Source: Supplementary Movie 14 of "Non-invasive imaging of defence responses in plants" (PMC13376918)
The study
The authors engineer Nicotiana benthamiana and Arabidopsis plants that make their own light through the fungal bioluminescence pathway, with the luciferase gene placed under hormone-responsive promoters, and photograph them with consumer cameras during development and under attack by pests and pathogens.

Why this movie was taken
It is part of the long-term imaging of untreated plants during normal growth; companion movies show a constitutive (p35S) line and a salicylic acid reporter. Here a single N. benthamiana plant, followed from about the 4-leaf stage, carries the luciferase nnLuz under the jasmonate-responsive ORCA3 promoter; the other pathway genes are always on. Light emission therefore reports promoter activity, though it also depends on tissue metabolism. One panel; the colours are false and show luminescence intensity, from black/blue (low) through purple, red and orange to yellow/white (high), colour bar 1 to 107, units not given. Exposure 30 s, one picture every 30 min; the printed clock runs from 0 to 51 days. No scale bar.

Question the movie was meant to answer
Where in the plant, and when during growth and flowering, is the jasmonate reporter active, and how does its brightness change over time?

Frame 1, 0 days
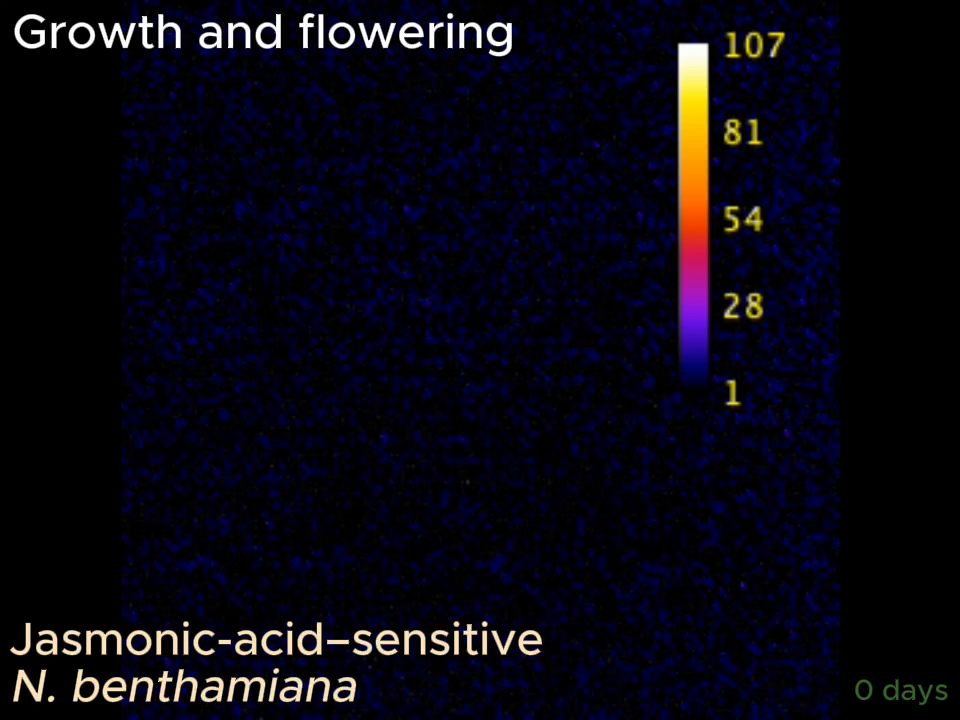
This young tobacco relative, at about the four-leaf stage, makes its own light from its own metabolism. In the fungal pathway, cells convert caffeic acid, a phenylpropanoid, to hispidin and then to the luciferin 3-hydroxyhispidin, which nnLuz oxidises with oxygen to emit a photon. Here only nnLuz is conditional. In other work, bioactive jasmonate (JA-Ile) binds the COI1 receptor and triggers destruction of JAZ repressors, freeing MYC2-type factors that activate the ORCA3 promoter. Jasmonate is best known for wound and herbivore defence, but it also acts in flower development, so an untreated plant should show where and when growth alone engages the pathway. Because caffeic acid supply, oxygen and energy also shape the light, the constitutive line is the needed comparison.

At day 0 the plant gives no detectable reporter signal: no leaf, stem or shoot apex stands out from faint speckle, which extends across the whole imaged area and is most likely camera noise. The simplest reading is that ORCA3 promoter activity is very low in the unstressed young plant. Small tissue mass or limited luciferin could also keep emission below detection in a 30 s exposure, so this darkness does not prove that jasmonate is absent.

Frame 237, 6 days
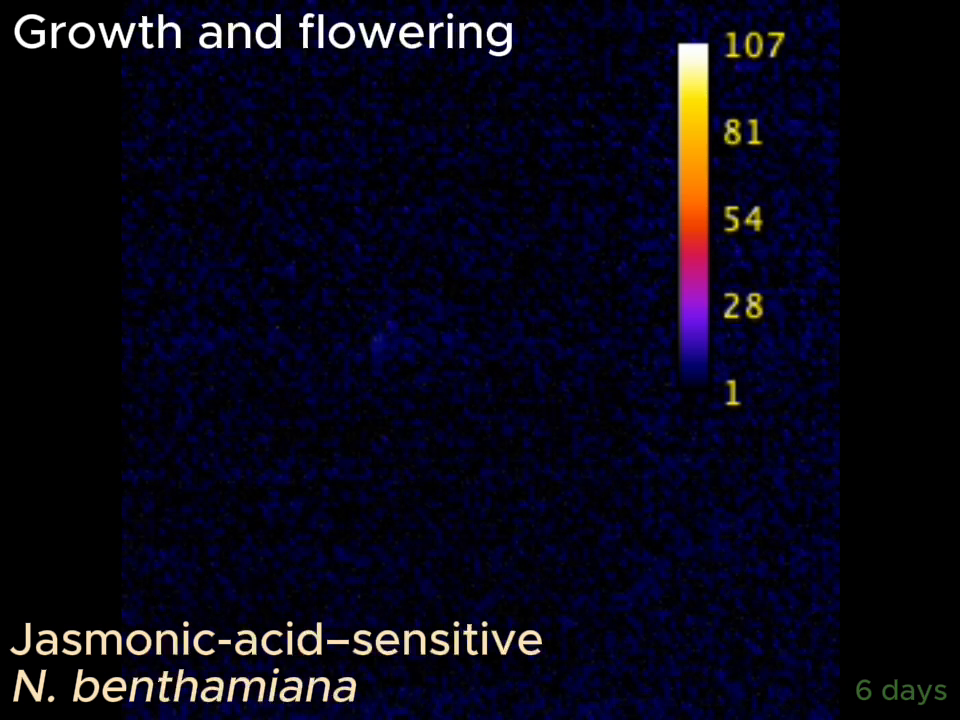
The plant is emitting light from one small site, while the rest of it stays at the noise floor. By day 6 a faint, compact patch stands slightly above the speckle. In daily averages the same place is already the brightest in the field from about day 1, and it strengthens by days 4 to 5. Random camera noise should not keep returning to one spot, so a living source is likely, though the signal remains at the very bottom of the scale.

No leaf or stem outline is visible, so the tissue cannot be identified; my guess is the shoot apex with its youngest leaves, where small, dense, metabolically active cells are packed together. A slow rise over days fits growth and gradual developmental expression better than a wound response, which in other work raises jasmonate within minutes to hours. More cells or more luciferin could brighten the site without any increase in ORCA3 promoter activity per cell. Expanded leaves, if present, still show no detectable reporter output.

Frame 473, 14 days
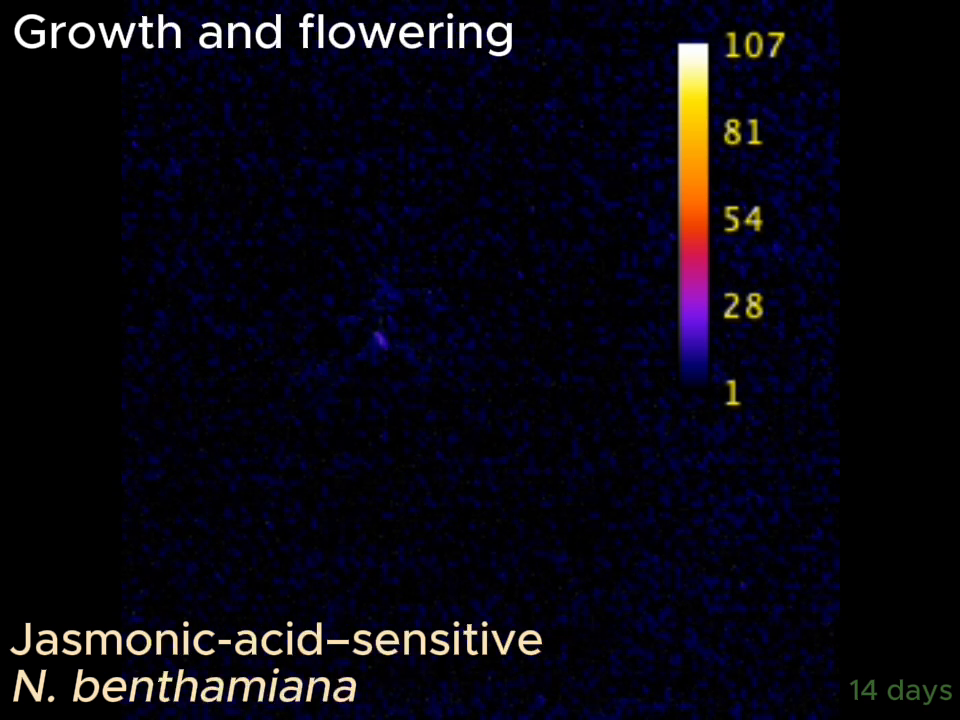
The plant now clearly makes light from one small centre, which confirms the living source suspected at day 6. This focus hovers near the noise around day 8, is distinct from about day 9, and by day 14 is the strongest signal yet, though still only in the lowest quarter or so of the scale. It stays in nearly the same place, and fainter patches appear beside it, one elongated like a young leaf at day 12. That arrangement strengthens the guess that the focus is the shoot apex with its youngest leaves.

Reporter output is thus concentrated in what is probably the growing tip, while any expanded leaves stay near background. ORCA3 promoter activity may be higher in young cells, or these small, dense cells may supply more luciferin per area, with the signal diluting as leaves expand. The build-up over days, without a flare in the sampled frames, still favours development over wounding. No flower structure is recognisable.

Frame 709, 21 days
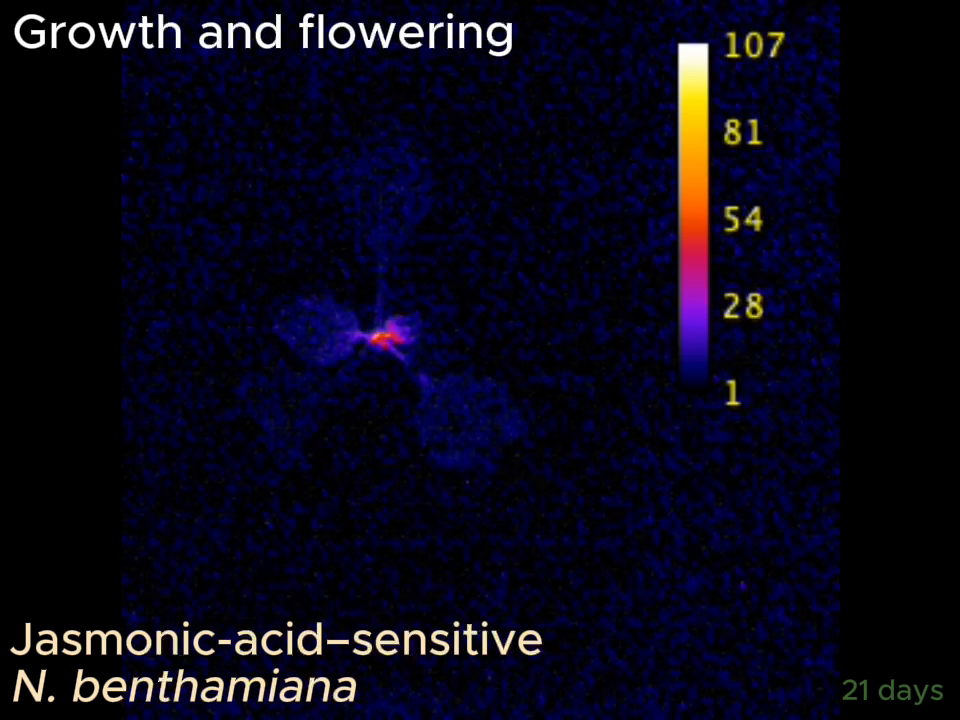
The shoot apex is now turning out leaves one after another, and the reporter is strongest where they form. Blades on petioles radiate from the bright centre, so the guess that it is the apex with its youngest leaves now looks sound. Its peak rises from the lowest quarter of the scale to about the middle, mostly between days 16 and 19, then roughly levels off while the lit cluster widens.

One young leaf starts as a bright streak at the apex around day 16, then grows outward and its blade fades to near background by day 21. A second opens on the opposite side after day 19, and another still-bright young leaf sits beside the apex. Each leaf thus dims per area as it expands, through falling promoter activity, dilution of luciferase and luciferin, or thinner tissue. Petioles outshine blades, perhaps because of their thickness or vascular tissue. Without the constitutive line, this gradient cannot be assigned to jasmonate alone. No flare suggests wounding, and no flowers are recognisable.

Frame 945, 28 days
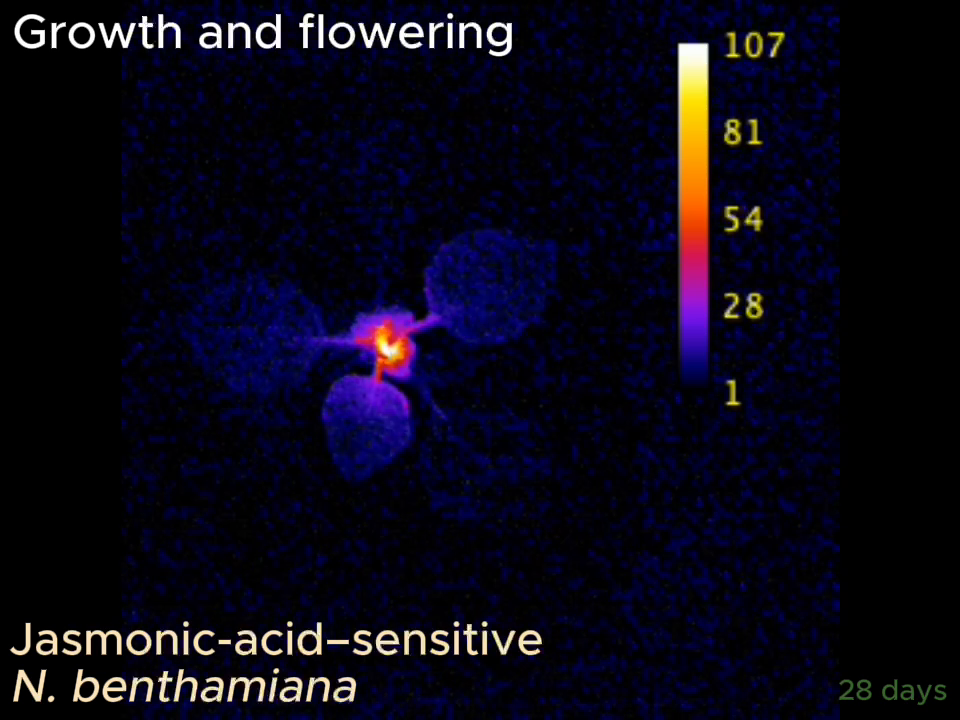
The shoot apex is strengthening its reporter output while it keeps producing leaves. Its peak steps from mid-scale to about nine-tenths of the scale during day 22 and reaches the top by about day 24. After that the lit core mainly widens, and by day 28 a rosette of small young leaves surrounds it. White areas may be clipped, so a further rise could be hidden.

The young leaf beside the apex at day 21 expands and dims, repeating the earlier pattern. The next emerges around day 24, and its blade at day 28 is clearly brighter than an earlier leaf was at similar size on day 21. Dilution by expansion therefore cannot explain everything: newer leaves probably start with more luciferase or luciferin, or have thicker blades. The oldest visible blades sink into the noise, while younger petioles stay bright.

Rising ORCA3 promoter activity near the floral transition is possible, but so is greater caffeic acid supply in a more vigorous shoot, or tighter packing of young leaves over the apex. No flower buds are recognisable. The apex holds its new level for days instead of falling back, which argues against an acute wound response.

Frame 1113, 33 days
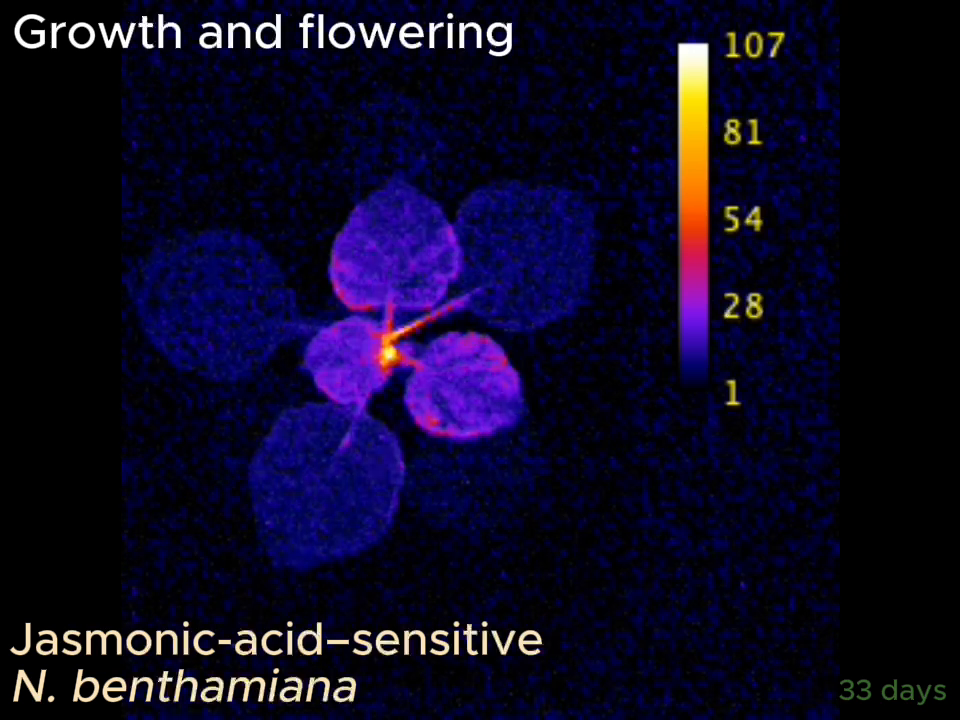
The shoot apex is releasing its crowded young leaves, so reporter output now spreads across expanding blades. Two leaves open out of the bright rosette from day 28, and a third unfolds on the other side by day 32, with expansion fastest after day 31. The core shrinks and slips just below the top of the scale, probably because the stacked leaves separate, although lower ORCA3 promoter activity or luciferin supply is possible.

The leaf bright at day 28 grows and dims as before. The newest blades instead hold roughly a quarter of the scale while enlarging, well above older leaves at similar size. Continued luciferase and luciferin production must therefore largely offset dilution. Their margins outshine the lamina from about day 29, through local promoter activity or simply curled, edge-on tissue.

By day 33 a narrow streak toward an older blade brightens, probably its petiole, though a young leaf seen edge-on would look similar. No flower buds are recognisable.

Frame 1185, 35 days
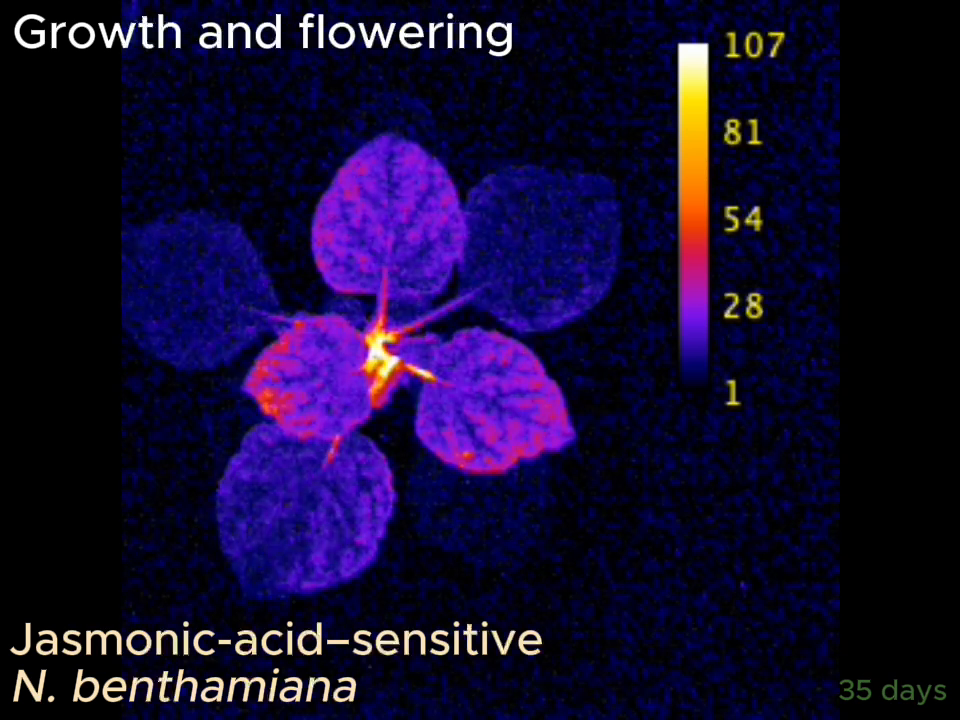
Blade tissue is gaining reporter output while it grows, so synthesis of luciferase, luciferin or both must outpace dilution. The three newest blades enlarge and brighten, and the older blade that had been fading recovers without shrinking, which breaks the earlier rule that leaves simply dim with age. The oldest leaves rise only slightly. Blades of the companion constitutive plant also brighten over these days, but less, so shared metabolism explains part of the gain and ORCA3 promoter activity may add the rest.

The youngest of these blades turns nearly edge-on and flattens again on days 33 and 34. These movements coincide with daily brightness peaks that the constitutive plant shares. A raised blade packs more emitting tissue into each point of the image, so leaf posture can exaggerate a peak.

Veins emerge as darker lines in the brighter lamina, placing most emission between them, probably in mesophyll. In the constitutive plant the main veins outshine the lamina, so the dark veins here probably reflect promoter activity rather than missing luciferin. Petioles also change separately: the streak from day 33, now clearly a petiole, fades; another flares around day 34 and subsides; a third is intense by day 35. Local jasmonate signalling, mechanical strain or changing orientation could each contribute.

The apex returns to the top of the scale and broadens into several bright lobes, perhaps new leaves, axillary shoots or early buds, but no flower is recognisable.

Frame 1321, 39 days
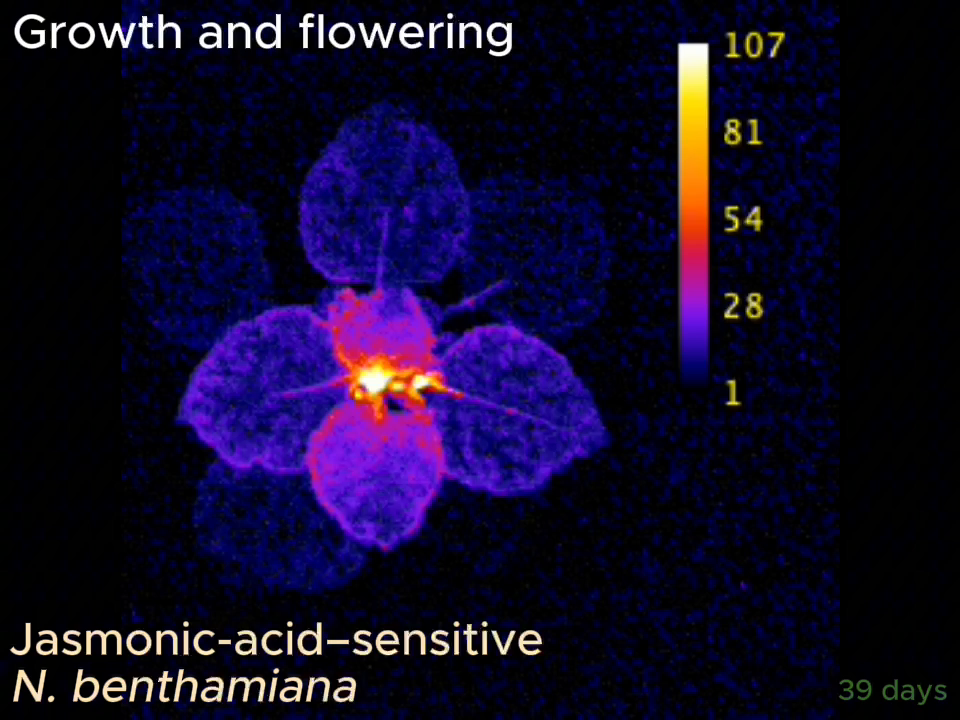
The apex is unfolding another pair of leaves while blade output falls again, so the gain at day 35 was temporary rather than a lasting escape from dilution. One leaf opens from day 36 and a second spreads across the opposite side after day 38. At least some of the earlier lobes were therefore leaf primordia. Both start bright and dim as they enlarge, while the older upper blade falls to about a quarter of its day 35 peak though it has not shrunk. Blades of the companion constitutive plant also dim over days 36 and 37, but they recover on day 38 and these do not, so the later decline may belong to the ORCA3 promoter or to leaf age rather than to shared luciferin supply.

Blades brighten together late on day 35 and at the start of days 38 and 39, with weaker swings between. The constitutive plant peaks once per day of the printed clock, at these same times. That identifies the pulses as a daily rhythm in metabolism, environment or leaf posture that acts on both plants, not local wounding or a jasmonate-specific pulse.

By day 39 the apex stays at the top of the scale, and a second focus sits near a petiole base, perhaps an axillary bud. One midrib lit up along its length by day 37; midribs and petioles are also bright in the constitutive plant, so this need not be local jasmonate signalling. No flower is recognisable.

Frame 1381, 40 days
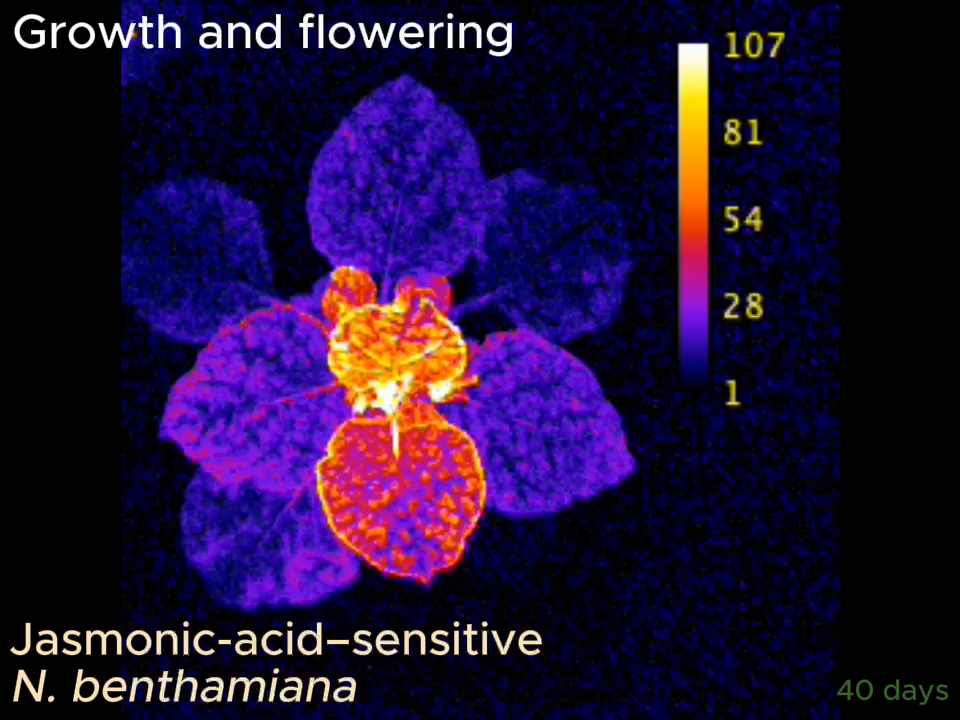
The shoot rides a daily peak to a higher output than any before. Young leaves brighten and partly relax during day 39, then climb again late on day 40. The youngest open blade nearly doubles within about half a day and nears the top of the scale, and the blade opposite gains about half. It is also raised toward the camera, which exaggerates its brightness per area. The companion constitutive plant peaks at the same moment, by about 1.4-fold from its trough against about 1.6-fold here, so most of this swing is a shared daily rhythm and only the excess could belong to the ORCA3 promoter.

The gain is not proportional across leaves. Most older blades rise by only about 20 to 30%, while the older blade that recovered on day 35 more than doubles, partly because a patch lights near its tip. Even the oldest leaves strengthen slightly, so the day 35 idea that they hardly respond was too strong. Age-dependent capacity fits better than a uniform systemic pulse. The local patch could be mild stress, early senescence or light from the bright young blade beside it; no injury is visible.

Local differences persist: margins, some young veins and a petiole lead. Two small leaves emerge behind the bright blade, and no flower is recognisable.

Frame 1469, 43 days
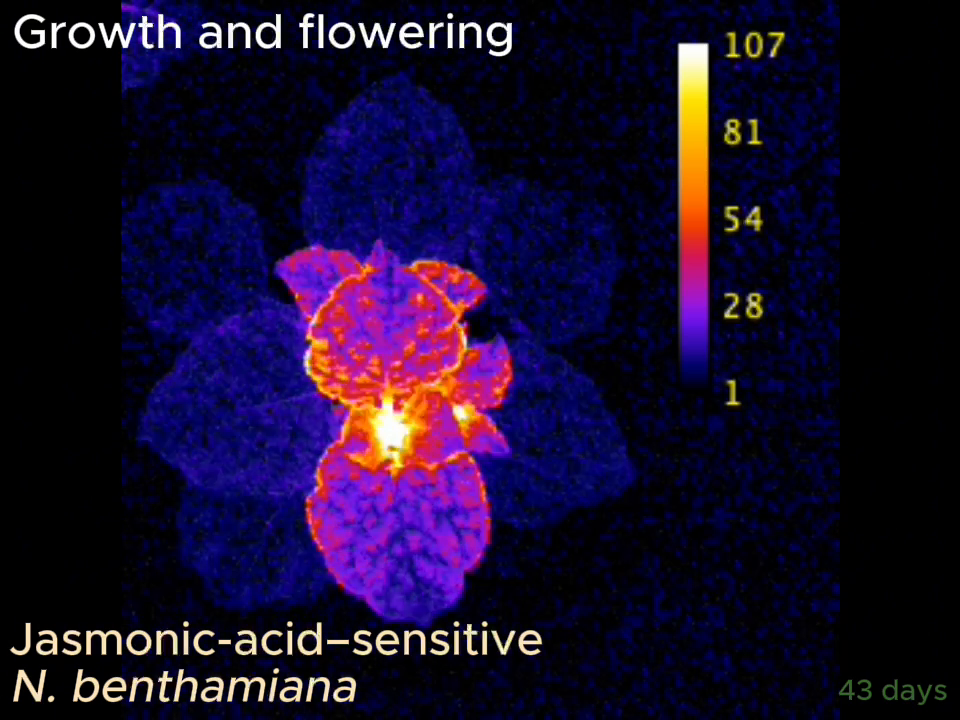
The day 40 surge proves to be one of a series of daily peaks, and by day 43 the open blades have fallen back to about their level before it. Young blades dip early on day 41, peak again at the start of day 42 and then decline, while the apex stays saturated. The two peaks lie one day apart, and the companion constitutive plant peaks at both times, so the rhythm is shared and does not report jasmonate pulses. Between the peaks total output here stays well above its earlier troughs, which the constitutive plant does not match, so a plant-specific rise lasting about two days rides on the rhythm; promoter activity, growth or this plant's own metabolism could cause it. On day 43 the constitutive plant instead gains strongly as this one fades. Loss of light within hours also implies that luciferin supply or luciferase level turns over quickly.

The older blades mostly decline toward noise and barely share the day 42 rebound, so younger tissue retains greater capacity. The bright patch on the older lower blade fades too, making progressive senescence less likely there.

At the rebound the young blades' veins stay dark against bright lamina, while veins of the constitutive plant are brighter than their lamina. This supports ORCA3 promoter activity centred between the veins, probably in mesophyll. Small leaves unfold beside the second focus, strengthening the axillary-bud guess, while new blades spread around the saturated apex. No flower is recognisable.

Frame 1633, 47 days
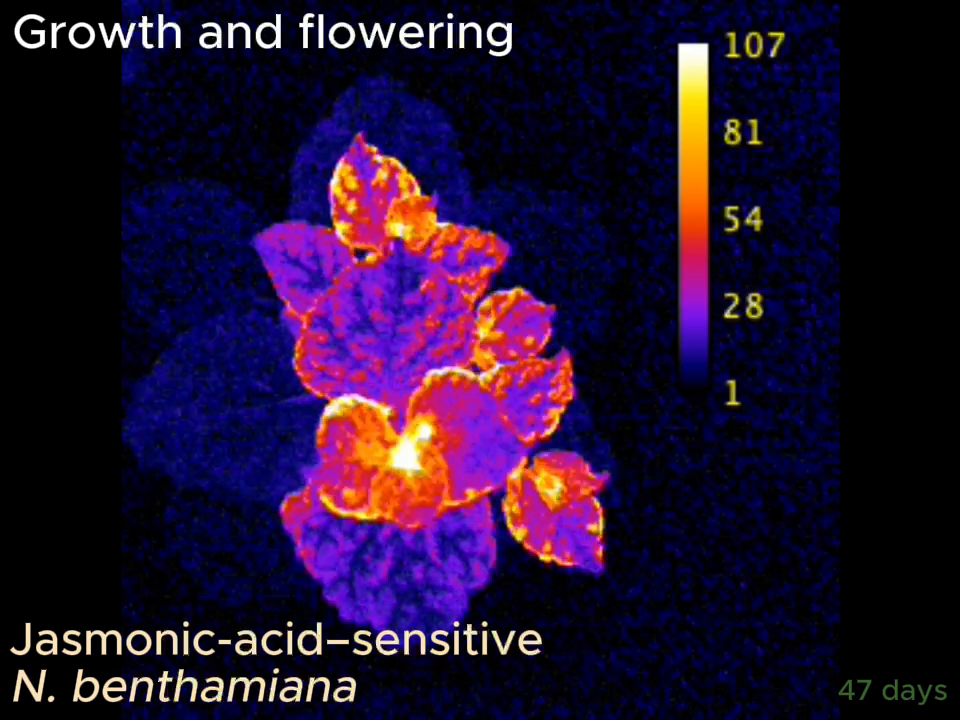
The plant is now branching: side shoots grow out with their own bright young tips, which largely confirms the axillary-bud guess. The second focus moves outward on a lit stalk by day 44 and is then covered and uncovered about once a day, as the leaves over it move, before standing clear among small leaves on day 47. A similar tip emerges behind the large upper blade, and more small leaves push out between them. High reporter output thus marks young shoot tips generally, not just the main apex. In other work, weakened auxin-based apical dominance around flowering releases such buds; that is probable here.

The main apex unfolds broad new leaves, fastest from day 44 to 45. Young tissues brighten together once a day, with peaks of roughly equal height from day 44 to day 47, and the saturated core swells and shrinks with them. The companion constitutive plant peaks at the same times and swings more widely, so the rhythm reflects shared metabolism, environment or leaf posture rather than jasmonate. Brightness peaks coincide with the times the leaves lift and expose the side tip.

Larger blades dim as they expand, and the oldest sink into noise, perhaps also through shading. Dark veins and bright margins persist in the larger blades. A small lobe beside the apex might be a bud, but no flower is recognisable.

